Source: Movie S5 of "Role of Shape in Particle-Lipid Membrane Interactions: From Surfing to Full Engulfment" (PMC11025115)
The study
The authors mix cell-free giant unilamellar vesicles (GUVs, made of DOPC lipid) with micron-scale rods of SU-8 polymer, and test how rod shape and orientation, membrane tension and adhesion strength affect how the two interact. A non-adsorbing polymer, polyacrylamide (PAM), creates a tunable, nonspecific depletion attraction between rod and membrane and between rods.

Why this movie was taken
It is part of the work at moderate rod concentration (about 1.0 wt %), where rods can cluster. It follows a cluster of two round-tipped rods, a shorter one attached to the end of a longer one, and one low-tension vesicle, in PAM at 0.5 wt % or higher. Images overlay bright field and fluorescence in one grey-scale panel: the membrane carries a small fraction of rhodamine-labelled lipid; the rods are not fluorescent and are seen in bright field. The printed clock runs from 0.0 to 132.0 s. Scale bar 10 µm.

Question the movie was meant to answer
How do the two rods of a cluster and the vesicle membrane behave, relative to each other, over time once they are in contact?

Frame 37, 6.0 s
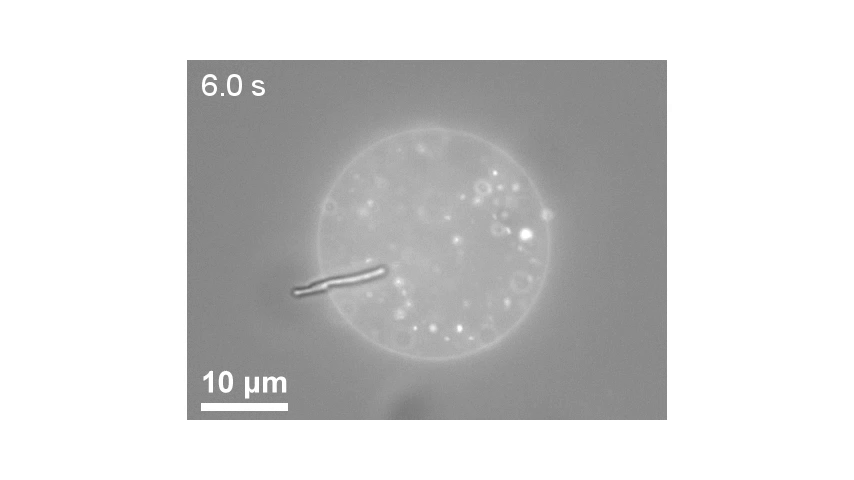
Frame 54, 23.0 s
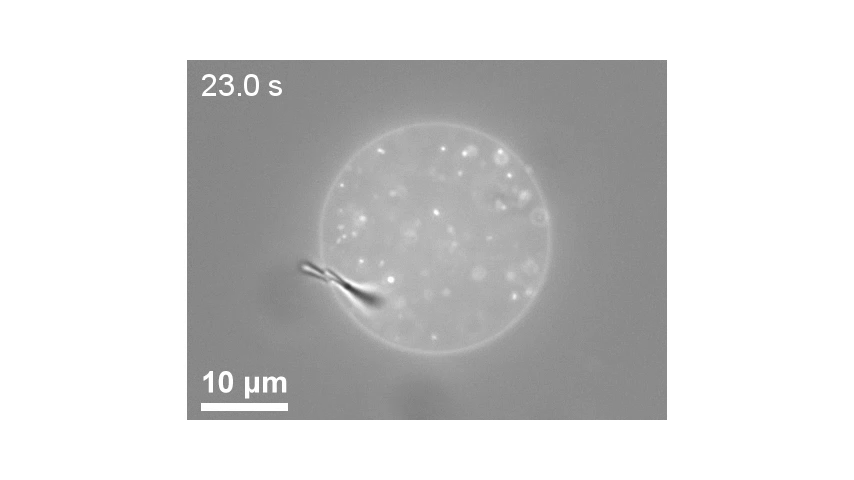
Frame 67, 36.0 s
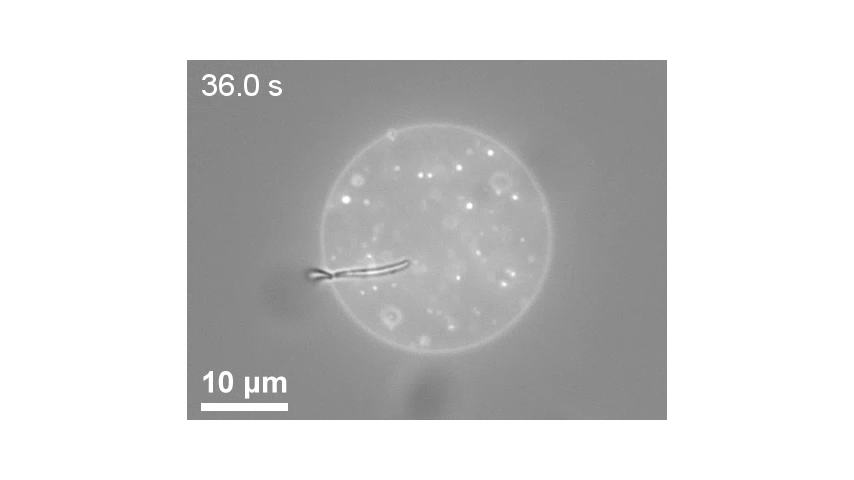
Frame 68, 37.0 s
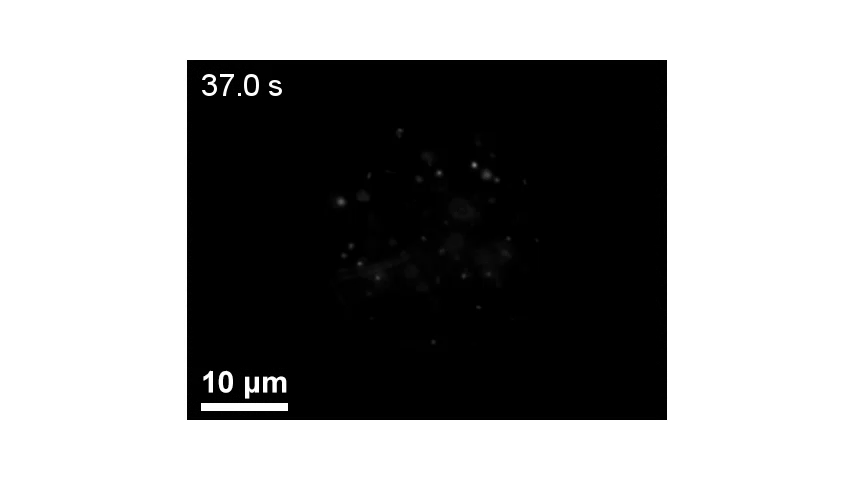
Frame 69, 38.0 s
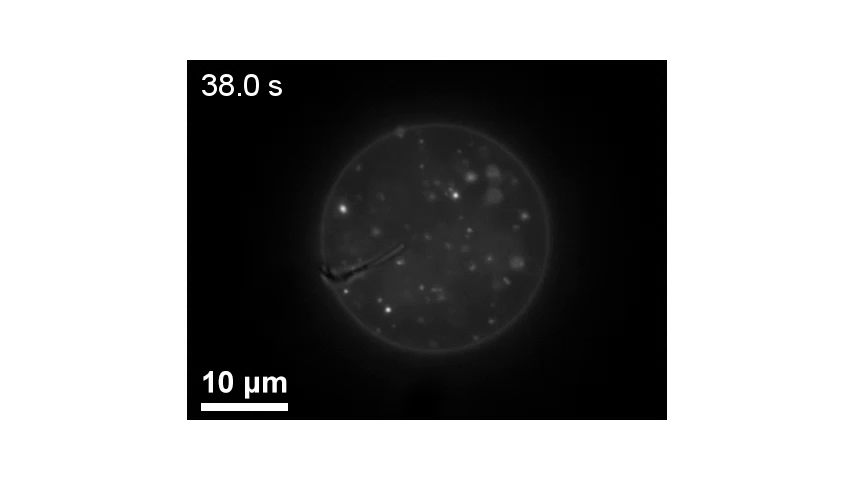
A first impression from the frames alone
Engulfment stalls at the rod-rod joint for about 80 s between two abrupt entry steps. Seen: the longer rod moves inside the outline between 5 and 6 s. Its reach then stays near 9 µm while the shorter rod remains at or outside the contour until about 87-88 s. Established: each wrapped patch gains adhesion energy but costs bending and tension. Inference: the step or kink at the joint is a local barrier crossed by a rare fluctuation. A second possibility is that the first step uses up spare membrane area and raises tension, so the stall would be global and unrelated to the joint. The background predicts neither the length of the pause nor its cause.

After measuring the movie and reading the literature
Second rod rests side-on before being engulfed
In the one event filmed, a vesicle swallows the longer of two stuck-together plastic rods at once, while the shorter slides along it, lies on the vesicle surface for about 80 seconds on the movie's clock, and then goes in too, as the authors already describe.

What causes the wait could not be tested here: it would need many clusters, matched single rods, or a release of tension during the pause. What follows rests on one event, one cluster on one vesicle.

At contact the two rods lie side by side, overlapping near the outer end of the longer one. Between 5 and 6 s the longer rod goes in: overhang drops from 8.8 to 4.2 µm, with about 8 µm inside the outline. The cluster lengthens by about 2 µm in the same step. The short rod has slid along the long one, so the 'joint' is made by the first step.

During the next 80 s on the movie clock the short rod is not static. Its overhang falls to 2.5 µm at 20 s and 1.0-1.8 µm at 40-64 s, then reads somewhat higher as the focus changes. At about 68-81 s it lies along the vesicle surface. By eye it swings into line at 87-88 s. The measured overhang shows no clean jump there: it declines over several seconds in blurred frames, and frames at 97-105 s are dark. Step one is abrupt; step two is less certain.

The motion is seen. That the short rod is side-wrapped, then fully wrapped, is the authors' reading, which fits. A barrier leaving the side-wrapped state is my preferred cause, at about even odds. Crossing the junction could give the same picture; for dumbbells the neck is the slowest step. A tension rise is weaker: the outline smooths after step one, but from two comparable frames, it roughens again later, and the control was poor. In Movie S6, 2 of 2 single rods are seen going in by about 7 s, after sitting near the outline for several seconds. They were placed by magnet, contact time is unknown, and they are shorter, so they do not settle the question.

The apparent shrinkage of the vesicle goes with loss of sharpness and is probably mostly focus.

The paper reports this sequence: the shorter rod 'slid off and remained on the vesicle surface in a side-wrapped state' and later became fully wrapped; Fig 3a shows it, and the caption calls it step-wise. I found no explanation of the waiting time. The records of time disagree: panels labelled 0.0 and 53.2 s match movie frames 69 s apart, and the text says several minutes. The 80 s holds only on the movie's clock.

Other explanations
1. Barrier at the joint (the reader's first inference), about 25%. For: the junction sits at the contour through the pause, and crossing the neck is the slowest step for dumbbells (PMC10214445). Against: the joint is not fixed; it forms by sliding at step one. 2. Spare area used up, tension raised by step one, about 20%. For: contour roughness (modes 2-5) is 0.92-1.22% of R at 4-5 s and 0.22-0.69% at 6-14 s. Against: only two comparable frames before the step; the frame at 3 s reads 0.75% in a check and 3.4% in a check, so it depends on the fit window; values rise again to 0.57-1.6% at 66-76 s, when sharpness also falls; contact may itself distort the outline. Positive control poor: the S6 right panel goes from 1.8% to 1.3-1.4%, and the left panel fit failed (score 2.5-3.9). 3. Continuous creep: excluded for step one; for step two only narrowed, because measured overhang declines over 87-96 s. About 5%. 4. Focus or editing artefact: no blank or duplicated frame at either step, below 5%. The fall in fitted radius from 13.4 to about 10.9 µm goes with loss of outline sharpness and with settled rods sharpening; I infer mainly refocusing, but some real shrinkage cannot be excluded.

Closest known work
Nearest: PMC11025115 (source; opened), the same event with the same sequence. Left over: the approximate 2 µm slide, the overhang curve and the clock mismatch, which are measurements of a reported event, not a new finding. PMC10214445 (dumbbells in GUVs; opened in passages): trapping at the waist, neck crossing slowest, one-lobe wrapping only at high tension with the second lobe unattached; differs in fixed dumbbells, ligand binding and no sliding. PMC12636076, PMC9933614, PMC10372639: not opened, search openings only; shallow to full wrapping and shape effects. Bahrami, Raatz and Xiong on cooperative wrapping: known here only as cited by the source.

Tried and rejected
Vesicle radius as tension or area readout: confounded by focus. Speckle correlation as a clock check: near zero at all lags, uninformative. Fig 3a panel 4 by spot matching: failed; by eye like frames 153-157. Contour roughness control in S6: left fit failed, right changed little. Automatic overhang at 84-92 s: noisy, false values at 86 and 92 s. S6 as a no-pause control: weak, see report.

